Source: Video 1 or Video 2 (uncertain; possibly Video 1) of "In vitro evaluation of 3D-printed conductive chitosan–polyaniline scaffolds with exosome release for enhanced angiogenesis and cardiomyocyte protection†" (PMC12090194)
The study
The authors print scaffolds from chitosan (CS), with or without the conductive polymer polyaniline (PANI) and exosomes from bone marrow stem cells, and test how mouse HL-1 cardiomyocytes and human endothelial cells behave on them.

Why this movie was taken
It is part of the check for spontaneous contraction of HL-1 cells on conductive (CS–PANI) and non-conductive (CS) scaffolds. Which scaffold is shown here is not certain. Single panel, greyscale phase contrast (Leica DMi8 with CCD camera), no fluorescent marker. The authors analysed 30 s of video at 5 frames per second, but the real timing of this file is not stated. No clock or scale bar is visible. The white "screenrec" box at lower right of the first frame is a screen-recorder watermark.

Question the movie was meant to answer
Do the HL-1 cells on this scaffold contract, and if so, where in the field and how regularly?

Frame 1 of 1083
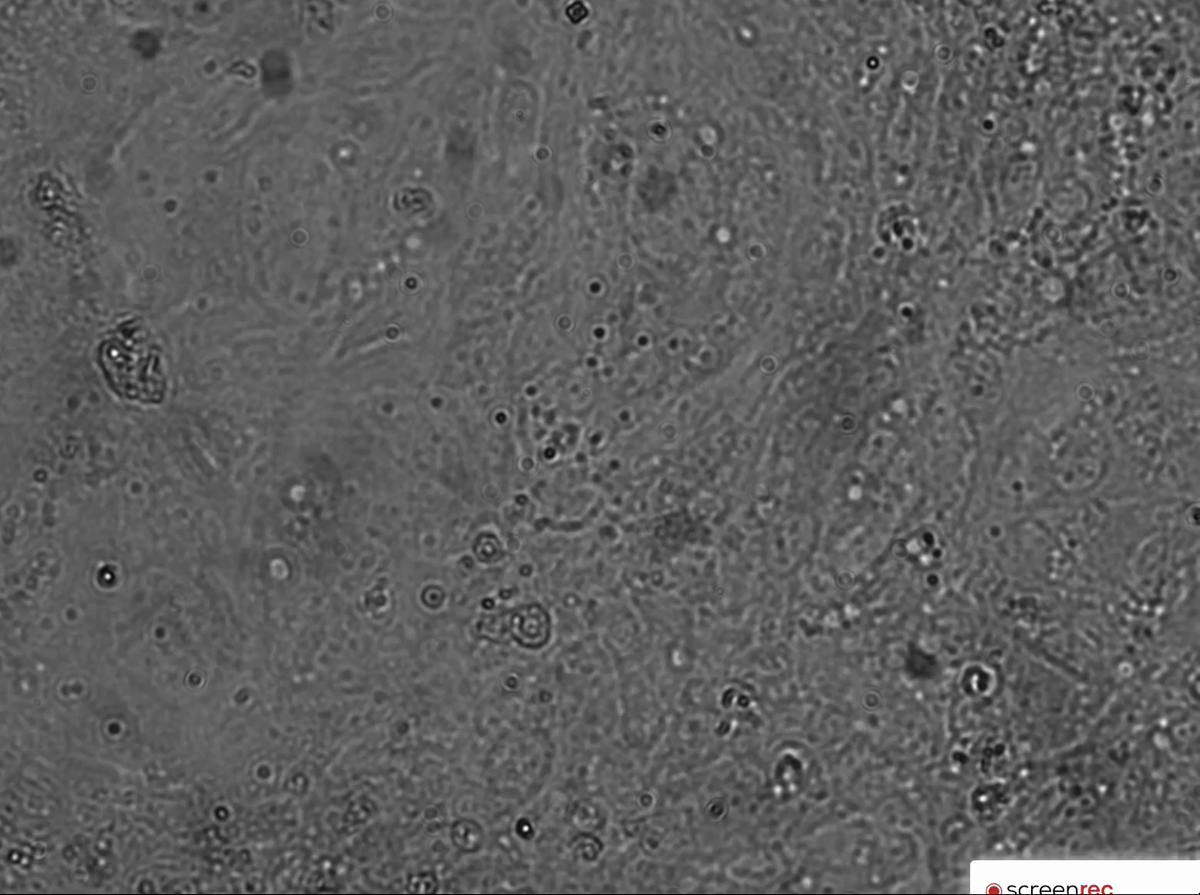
The HL-1 cells here form a flat, apparently near-continuous sheet, the arrangement in which these mouse atrial-derived cardiomyocytes can beat together. In other work, HL-1 cells depolarise spontaneously, helped by the pacemaker current. Calcium entering through L-type channels then triggers ryanodine receptors to release more from the sarcoplasmic reticulum, and myosin pulls on actin until calcium is pumped away. Connexin gap junctions pass the excitation from cell to cell, so a connected sheet can contract as a wave or almost in unison.

The experiment asks whether cells on this scaffold do this, and how regularly. Polyaniline might help link separated groups electrically, but which scaffold this is remains uncertain.

Without a label, contrast comes from differences in thickness and refractive index. The spread cells are thin, so their borders are faint; a few oval outlines toward the right are probably nuclei, and fine streaks suggest elongated cells or aligned fibres. The upper right is more granular, perhaps from crowded or vesicle-rich cells. Scattered round, ringed bodies are probably vesicles, debris or loosely attached dying cells, and could serve as passive markers if the sheet pulls on them. One still cannot separate resting from contracting cells; beating would need repeated, reversible displacement of attached structures.

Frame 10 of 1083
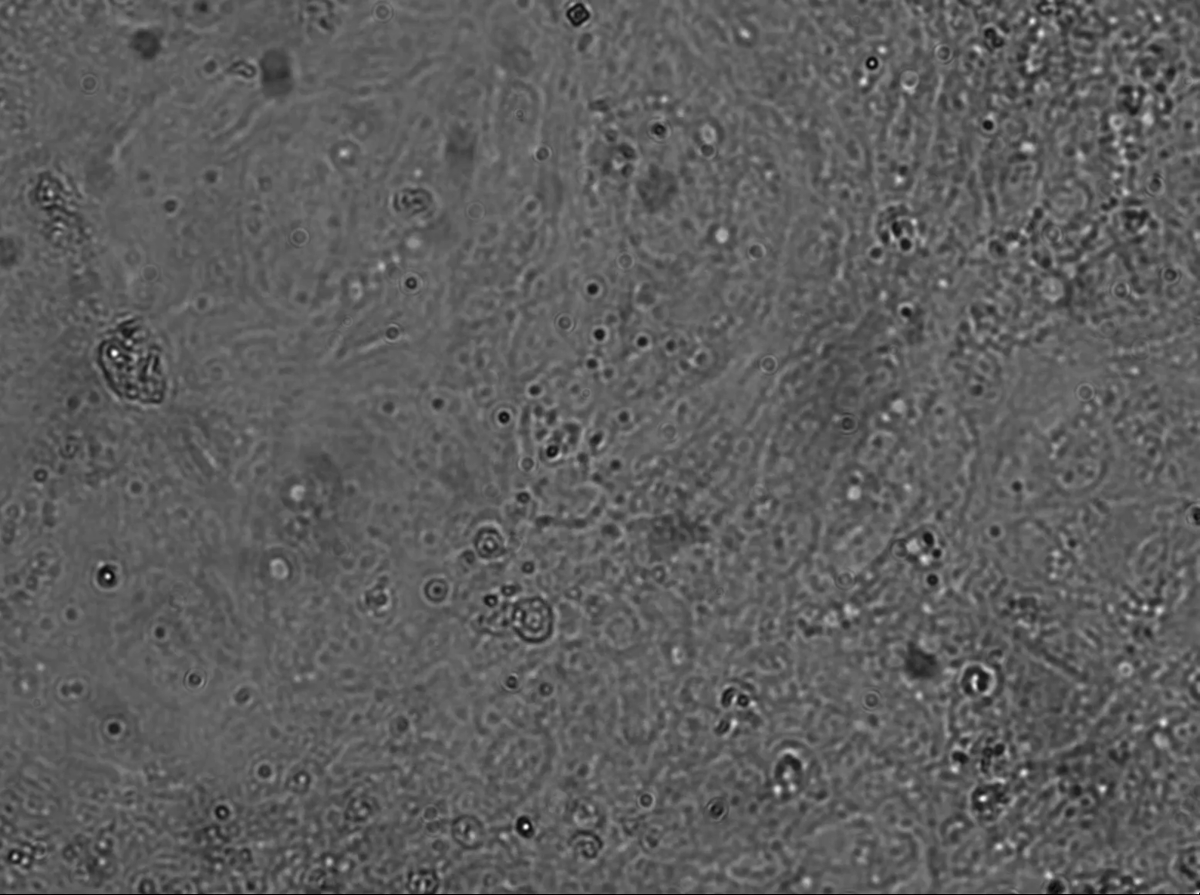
Cells in the middle of the sheet pull inward, the first contraction here. Attached bodies hold still through frame 5, are displaced by frame 7 and are pulled farthest near frame 9: the large ringed body and its smaller neighbours, below and left of centre, move up and rightward by roughly a seventh of the large body's diameter. Tissue above and to the right of the dark textured patch moves down and leftward, dark granules at upper left move mainly rightward, and the patch between becomes distorted. This convergence suggests active shortening, probably actomyosin force after a calcium rise, transmitted through adhesions to neighbouring cells.

The pull reaches farther than the central bodies. Tissue toward the lower edge moves up and tissue near the middle of the upper edge moves down, each by less than the bodies at the centre, while the left third and far right stay still. Stage drift is therefore unlikely. Some faint rings among the moving granules also stay put and are probably out of the cell plane, so ringed bodies mark pulling only in part.

The movement begins almost together across this broad band. Relaxation and rhythm remain unshown.

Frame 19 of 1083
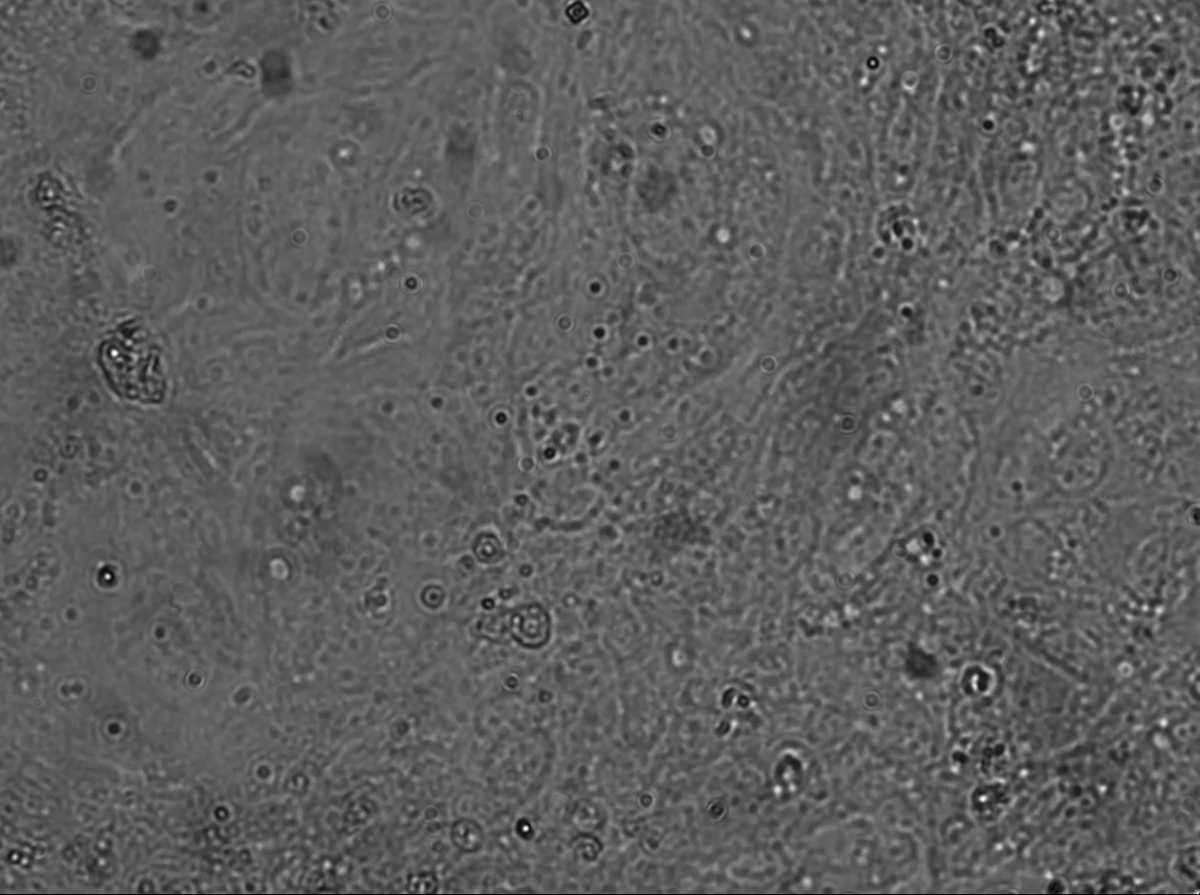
The contracting cells in the middle of the sheet now relax, completing one contraction–relaxation cycle. The large ringed body and its smaller neighbours slide back down and leftward, are essentially at rest by frame 13, and stay still to frame 19. Tissue above and right of the dark textured patch recoils the other way, so structures that had converged spread apart again. The dark granules at upper left settle more slowly, still creeping upward a little after the ringed bodies have stopped. This reversal supports a beat over one-way crawling or drift.

Underneath, SERCA and the sodium–calcium exchanger probably clear cytosolic calcium, letting myosin release actin while stretched cytoskeleton, neighbouring cells and substrate pull the tissue back. The early, rapid recoil followed by quiet fits that sequence, although calcium is not measured here.

Tissue toward the lower edge and the middle of the upper edge recoils along with the centre, so the beat strains a broad band of the sheet. The left third and far right show no clear displacement; any excitation reaching them produces no visible shortening. One beat cannot establish rhythm; that needs the next contraction.

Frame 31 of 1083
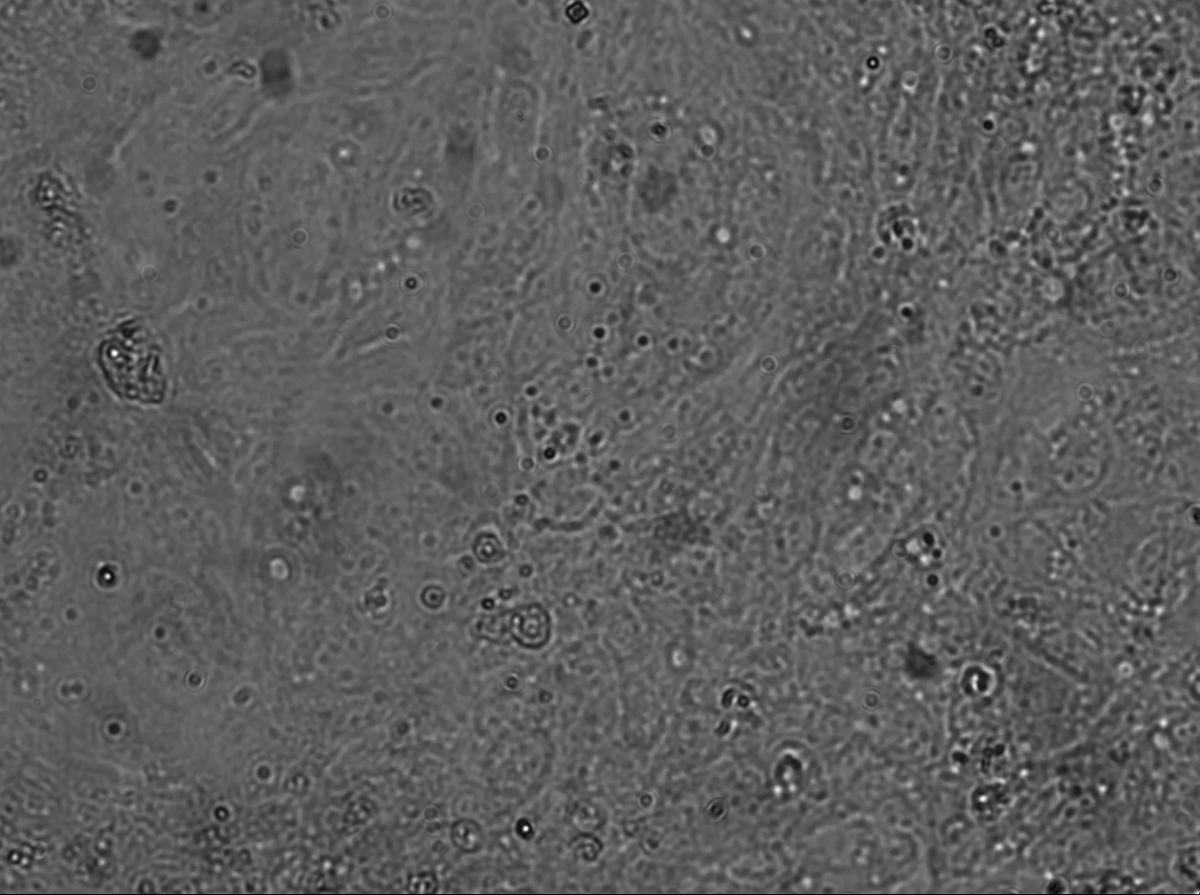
The central group stays at rest over this interval, in the quiet phase between beats. The large ringed body, its smaller neighbours and the dark textured patch keep the same positions from frame 19 to 31, and no other part of the sheet visibly shortens. The quiet has therefore lasted about 18 frames since most of the recoil ended, clearly longer than the visible shortening and recoil. With no appreciable creep, the tissue appears to have settled at a stable resting length, which again favours a discrete beat over crawling or drift.

In beating heart cells generally, calcium is kept low during this phase and the sarcoplasmic reticulum store is ready for release, while some cell in the network drifts toward threshold. In HL-1 cultures that need not be the cell that shortens: pacemaker current was found in only about 30% of cells (cited in PMC3938655), and contracting clusters lacked HCN channel protein but often lay near large HCN4-expressing clusters (PMC4490601). So these cells may pace themselves by another route or be driven by neighbours. Slow depolarisation moves nothing and would be invisible without a voltage or calcium reporter. Stillness alone cannot distinguish a normal pause from a group that fires only occasionally.

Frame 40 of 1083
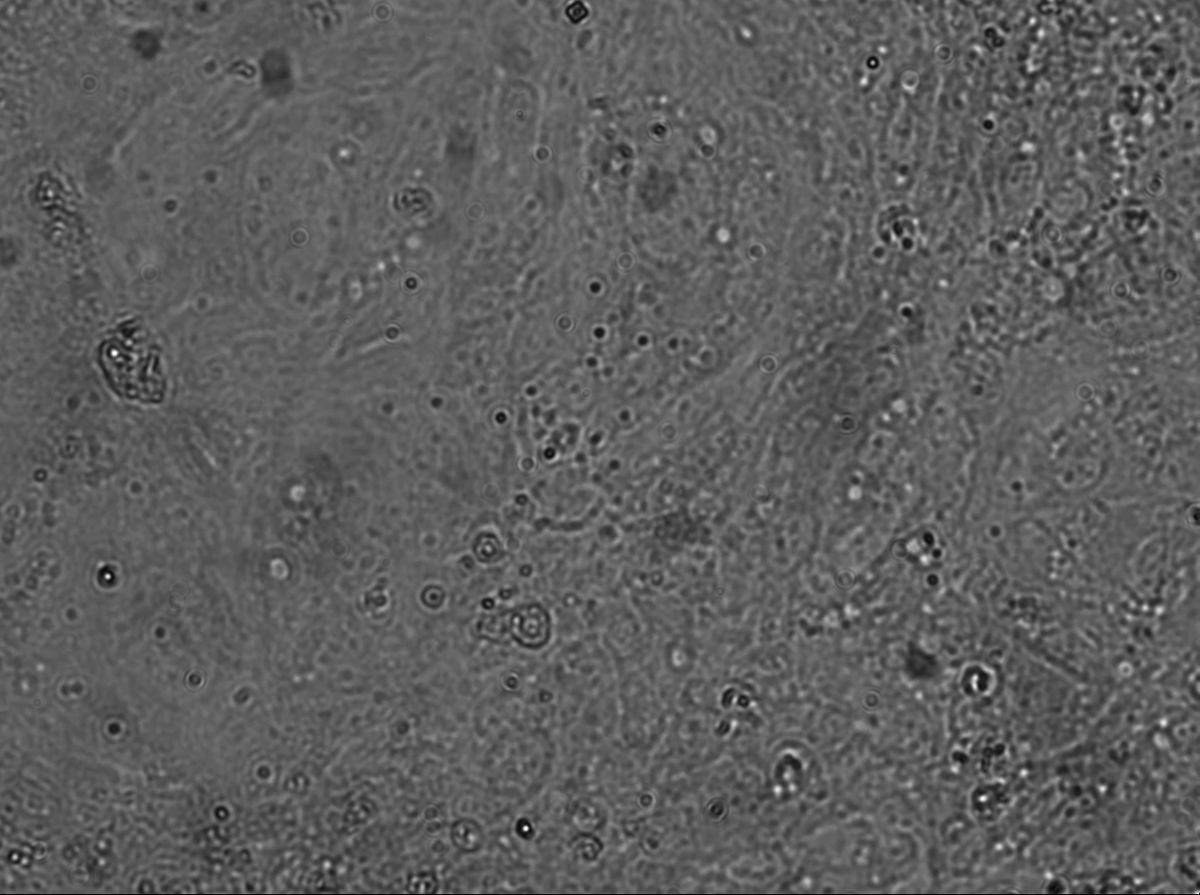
The sheet remains mechanically at rest, with no second beat by frame 40. The ringed bodies and dark textured patch that moved in the first contraction keep their places, and the thin, spread cells up and left of them show no shortening either, so no other group has fired during the pause.

Counting from the first onset near frame 7, the gap to the next beat must now exceed about 33 frames, with some 27 of them quiet since most of the recoil ended. This group therefore spends most of its time relaxed, but without a known frame rate that cannot be turned into beats per minute.

The length of the pause is probably set by how slowly the membrane drifts to threshold, or by how often excitation arrives from pacing cells elsewhere. A weak depolarisation that fails to trigger enough calcium release would look the same here.

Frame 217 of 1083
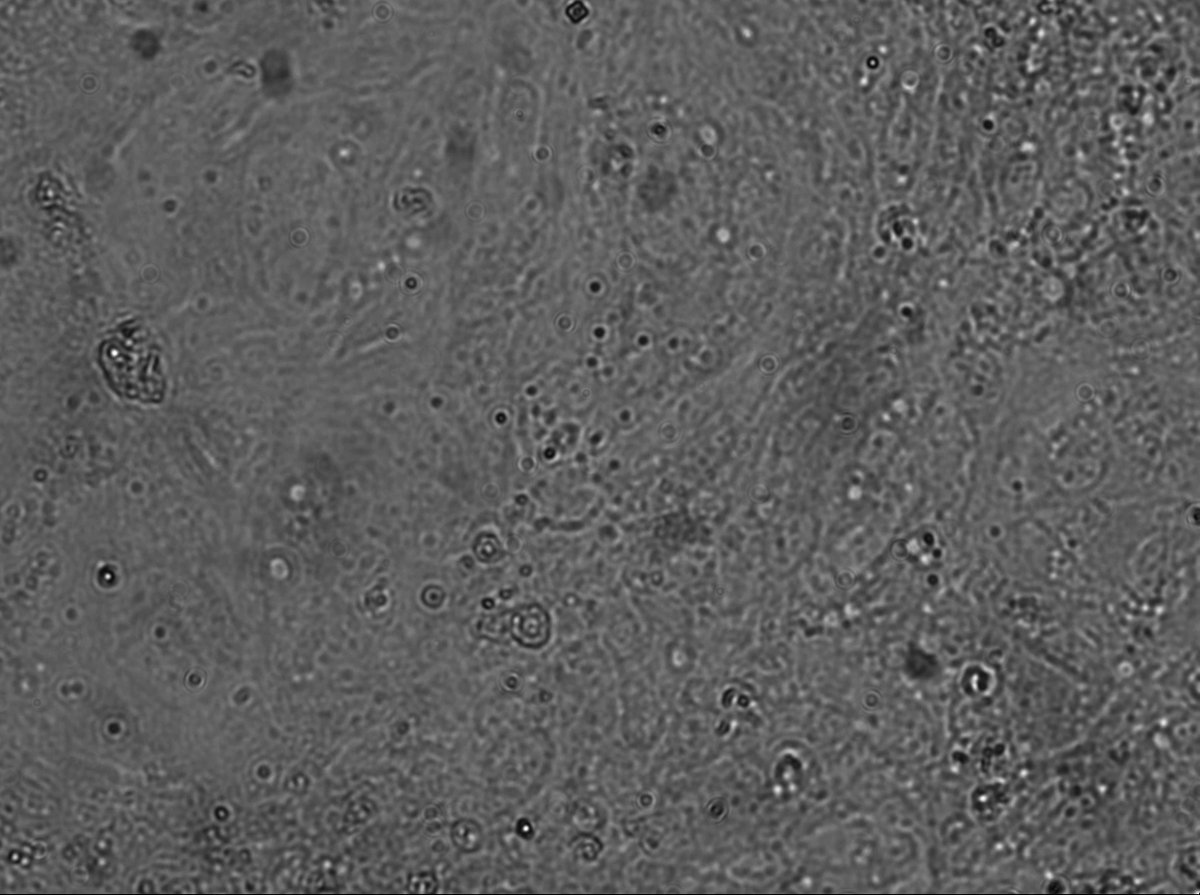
The central group beats again and again, so it is a repeated contractor rather than a one-off. After the long rest, the large ringed body and its smaller neighbours are pulled up and rightward five times, peaking near frames 43, 83, 119, 157 and 193–197, and are back at rest each time within a few frames. The direction matches the first beat, suggesting that the same cells pull along the same mechanical links.

The attached ringed bodies rest at frame 217 almost exactly where they did at frame 40. Relaxation therefore restores resting length each time, with no visible residual shortening or detachment. That fits calcium being cleared well enough between beats, though calcium itself is unseen.

Shortening again occupies only a small part of each cycle. It strains a broad band through the middle of the sheet, reaching the lower and upper edges, while the left third and far right hardly move. Those cells may be unexcited, poorly coupled, or too weakly contractile to move visibly.

Successive beats are about 35 to 40 frames apart, so the long pauses belong to a slow, fairly regular rhythm. That fits automatic pacing somewhere in or near the group; movement cannot show where.

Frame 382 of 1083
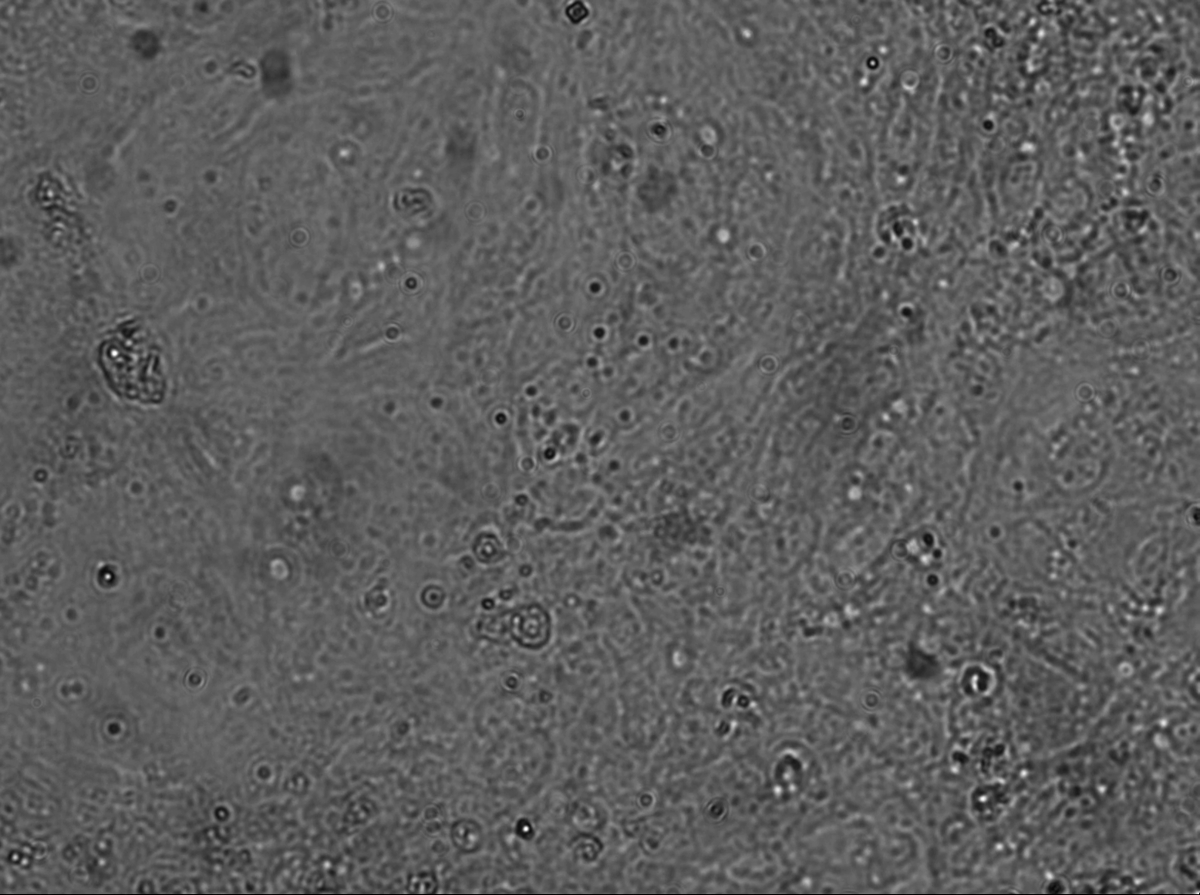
The central group keeps a steady run of brief beats that return to the same resting state. The ringed bodies are pulled upward and rightward near frames 235, 269, 311 and 349–351, then rest through 382. In the last of these they are at rest at 345, displaced by 347 and back by 355, so shortening and relaxation together take less than about 10 frames, followed by a quiet phase some three times longer.

The attached bodies rest where they did at frame 217, so repeated pulling has not visibly loosened or remodelled the group. The same direction of pull suggests stable adhesions and cell–cell links. The left third and far right still do not join in, while the middle band is strained out to the lower and upper edges.

The intervals here are about 37 to 40 frames with no skipped and no extra beat, so the regular rhythm is now followed beat by beat. A dominant pacing cell or small cluster would produce this, with excitation reaching the contractile cells each time.

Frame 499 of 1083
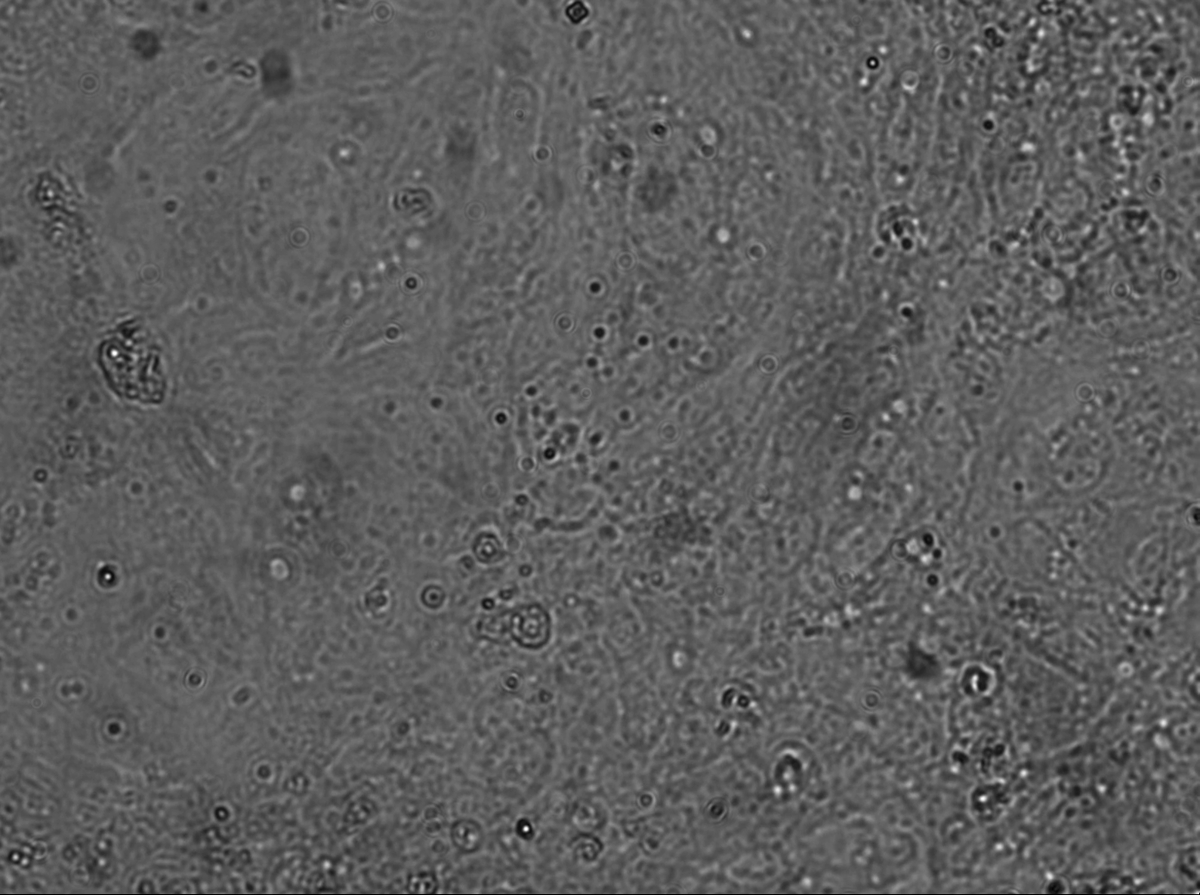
The central group fires three more beats on the same rhythm, peaking near frames 387, 427 and 465, then rests through 499. In the last, the large ringed body and its neighbours begin to move by 463, are pulled up and slightly rightward at 465, and have almost returned by 471. The dark textured patch loses definition during the pull and regains it with relaxation, suggesting that the cells beneath it shorten or are strained along with the attached bodies.

The intervals are about 38 to 41 frames, so from the beat near 348 to that at 465 exactly three cycles have passed and none was skipped.

Such steadiness fits automatic pacing, either within the group or from cells driving it; movement alone cannot tell which. Cells in the left third and far right still show no clear shortening, although tissue above and below the centre is pulled inward with each beat. The unchanged resting positions give no sign of contracture or detachment.

